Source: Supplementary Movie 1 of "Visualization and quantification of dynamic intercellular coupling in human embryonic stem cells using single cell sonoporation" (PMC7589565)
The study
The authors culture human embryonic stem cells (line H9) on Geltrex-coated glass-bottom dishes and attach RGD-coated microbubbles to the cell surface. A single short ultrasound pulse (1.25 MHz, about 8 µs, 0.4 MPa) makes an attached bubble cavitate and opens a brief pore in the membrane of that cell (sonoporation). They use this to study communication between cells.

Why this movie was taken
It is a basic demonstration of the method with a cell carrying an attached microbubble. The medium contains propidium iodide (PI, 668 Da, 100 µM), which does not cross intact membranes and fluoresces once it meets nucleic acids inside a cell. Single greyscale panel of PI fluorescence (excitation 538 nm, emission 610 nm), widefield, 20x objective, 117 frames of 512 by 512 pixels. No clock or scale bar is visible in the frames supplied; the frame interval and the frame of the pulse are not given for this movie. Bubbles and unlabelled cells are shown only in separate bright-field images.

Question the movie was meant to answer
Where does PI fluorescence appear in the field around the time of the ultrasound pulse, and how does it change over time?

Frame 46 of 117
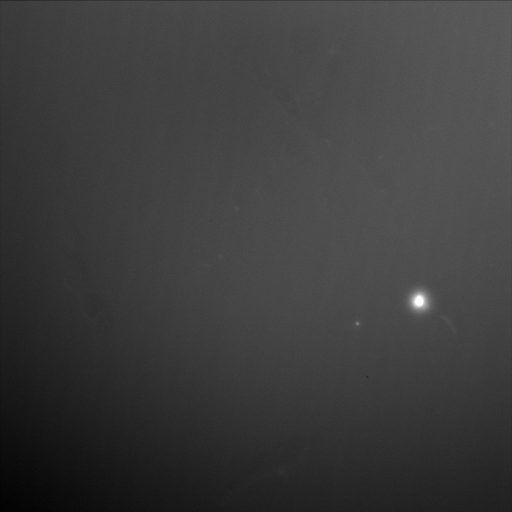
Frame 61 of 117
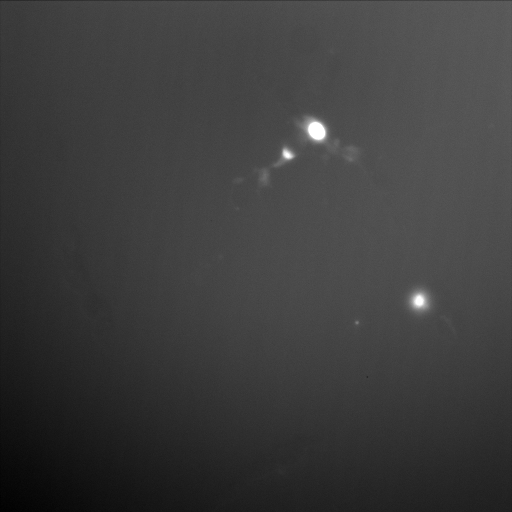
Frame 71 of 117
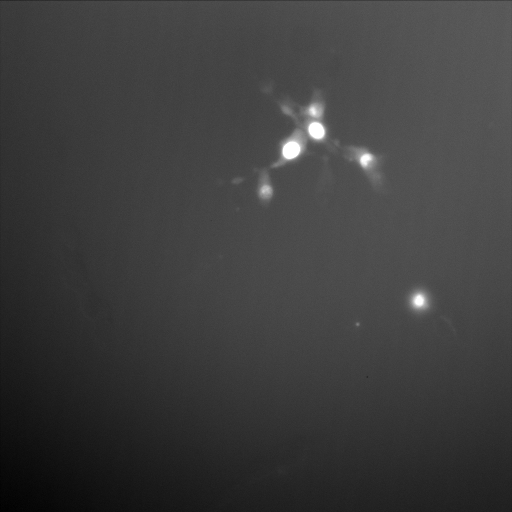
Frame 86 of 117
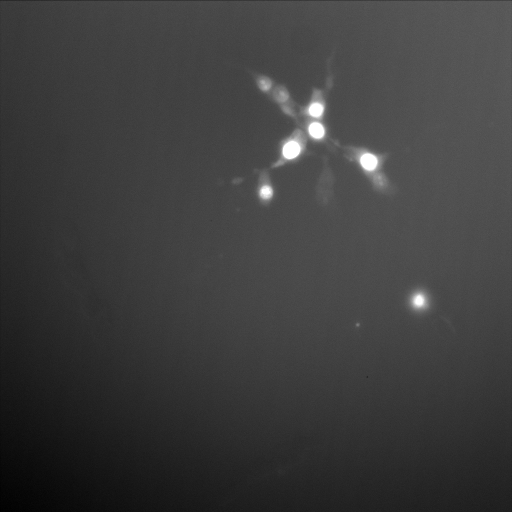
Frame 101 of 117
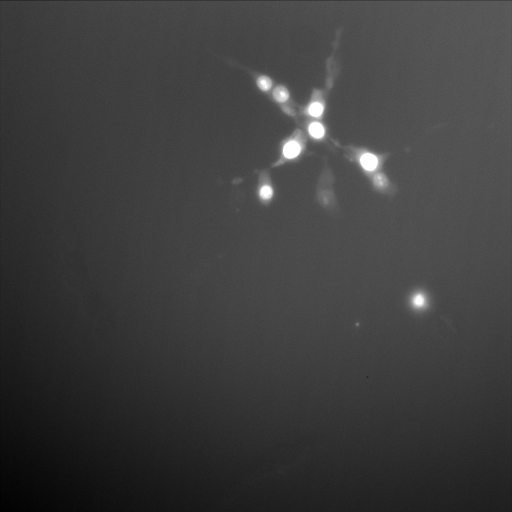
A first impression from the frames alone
Nuclei fill in two modes: a one-sided front in some, an even rise with nucleolar spots in others. Seen: the first nucleus is D-shaped at frame 60, the second is a crescent at 61 that grows across the nucleus by about 65-67, and the nucleus toward the dead body holds an incomplete crescent from about 67 to 73. At overlapping times the nucleus at the opposite end brightens across its whole area with visible spots, and later nuclei do the same. Established: abundant, tightly binding sites can turn diffusion into a sharp advancing front. Inference: a front suggests strong or nearby one-sided supply, while even filling suggests supply slower than mixing inside the nucleus. The mode might therefore help separate direct poration from relay, and the persistent crescent in a supposedly relay-fed cell is puzzling.

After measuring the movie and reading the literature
Dye crosses nuclei from the entry side
After bubbles puncture stem cells, dye crossed 15 of 17 scored nuclei clearly from one side, more steeply where it arrived faster, and one cell presented as fed by its neighbour filled from the opposite side, next to a probable second bubble that the figure does not mark.

The tests that would settle cause, a gap-junction blocker and unclipped faster imaging, cannot be run on these files. What follows separates what is seen from what is inferred.

The first reader saw some nuclei fill as a moving crescent and others brighten evenly. The crescents are real. N1 and N2 are partly clipped, but the eastern nucleus is an unclipped crescent in frames 63-68, with near-far asymmetry 0.87 to 0.60 and a perpendicular control below 0.1. Similar crescents occur in Movies S2, S3 and S5.

The two modes do not hold up. The 'even' south-western nucleus starts one-sided and evens out by about frame 70. Of 17 hand-picked nuclei, 15 begin clearly one-sided; one faint nucleus here and one directly loaded nucleus in S5 do not. Steepness rises with filling rate (Spearman 0.84, n=13), though pairs with equal rates differ, so nuclear size or entry route also matters. Linear diffusion with D about 0.86 um2/s fits the eastern nucleus, near the paper's 0.74; it fits the slow, spotted nuclei poorly. Slow, binding-retarded diffusion is the best explanation but binding is inferred. Local entry and slow PI spread are already described after sonoporation and electroporation.

Direction says more than mode. I tested it where several bubbles are visible. In S2, five of five nuclei, picked before enlarging the bright-field figure, were bright within 20 degrees of a nearby bubble; one had two equally near bubbles and would be 38 degrees off the other. In S5, three of three around one bubble agree roughly.

In the main movie, the eastern nucleus faces the hub, as expected if fed by its neighbour, so its crescent is not puzzling. N2 is the single exception to hub-facing: its bright side points 166 degrees away from N1 and 12 degrees from an unmarked dark dot in Figure 2A. In the first lit frame its far tip is bright while the path from N1 is dark. The simplest inference is that a second bubble punctured N2, so the 'single cell loading' example probably had two loaded cells. The paper arrows one bubble and shows only before and steady state. Against this, the dot is judged by eye, I noticed it after seeing the front, a small mark remains in Figure 2B, and frames about 5 s apart could hide fast passage. Figure 4 and Movie S3 hint at a similar case.

Deciding test: map all bubbles first, then image faster and unclipped with and without a blocker; N2 should still fill, the eastern nucleus should not.

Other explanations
1. Two modes, front = direct poration, even = relay (about 7%). For: N1 and N2 are the steepest in the main movie. Against: E is steep and faces the hub; SW and the north-western pair start one-sided; a nucleus beside S5's bubble 3 is nearly even; values are graded.
2. Saturable binding with a truly sharp front is needed (about 8%). For: N1 and N2 look sharp. Against: they are clipped; unclipped E is graded, keeps brightening behind its edge and is fitted linearly. Not excluded for N1 and N2. The two models were not compared directly.
3. Nuclear shape, focus or overlap (about 5%). For: E's notch at frames 72-75 may be shape or overlap. Against: edges move across fixed outlines in a still field, in three or more movies.
4. N2 fed by N1 with dye skirting the nucleus (about 15%), or by SW (about 5%). For: about 5 s between frames could hide quick passage through thin cytoplasm; SW is also lit at frame 60. Against: 0-1 counts facing N1 while the far tip reads 57; N2 is brighter than SW. No gap-junction blocker movie is available to decide.

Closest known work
PMC7589565 (source, opened): local entry and slow diffusion are there; nuclear filling is excluded from analysis.
PMC5832802 (opened at passages), nearest: HeLa, PI starts beside the bubble and spreads over the cell in 180 s. Same local entry; nuclei and relay not addressed in the passages read.
PMC5910485 (opened at passages): electropermeabilised U-937 cells, one-sided propidium evening out at mid-cell in about 60 s, slower than its size predicts; binding discussed without a firm cause. Different trigger, whole-cell regions.
PMC12373509 (abstract opening only): ultrasharp fronts in DNA condensates; not what is shown here.
PMC12663178 (abstract only): bacterial PI uptake against distance from a bubble.
Left as new: graded nuclear gradients, filling direction as an entry marker, and the N2 case in Figure 2.

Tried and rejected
Clipping as cause of all crescents: rejected by unclipped E. Two separate modes: rejected. N1 halo as cause of N3's gradient: rejected. Template match of S3 to the main movie scored 0.92 but lies on the pre-stained dead body, so it is no evidence of a shared field. Diffusion fits to the north-western pair and late SW failed and are not used. The far south-eastern mask failed and that nucleus is not counted. Angles in a check have the vertical axis flipped; a check and 42 angles are used, and S5 angles were sign-corrected. Fig 3A bubbles were placed by eye and mapped by dead and bright cells, good to about 5 px, so angles for the nearest bubbles (10 px) are uncertain by about 25 deg. Not runnable: blocker, free dye, unclipped or faster imaging.

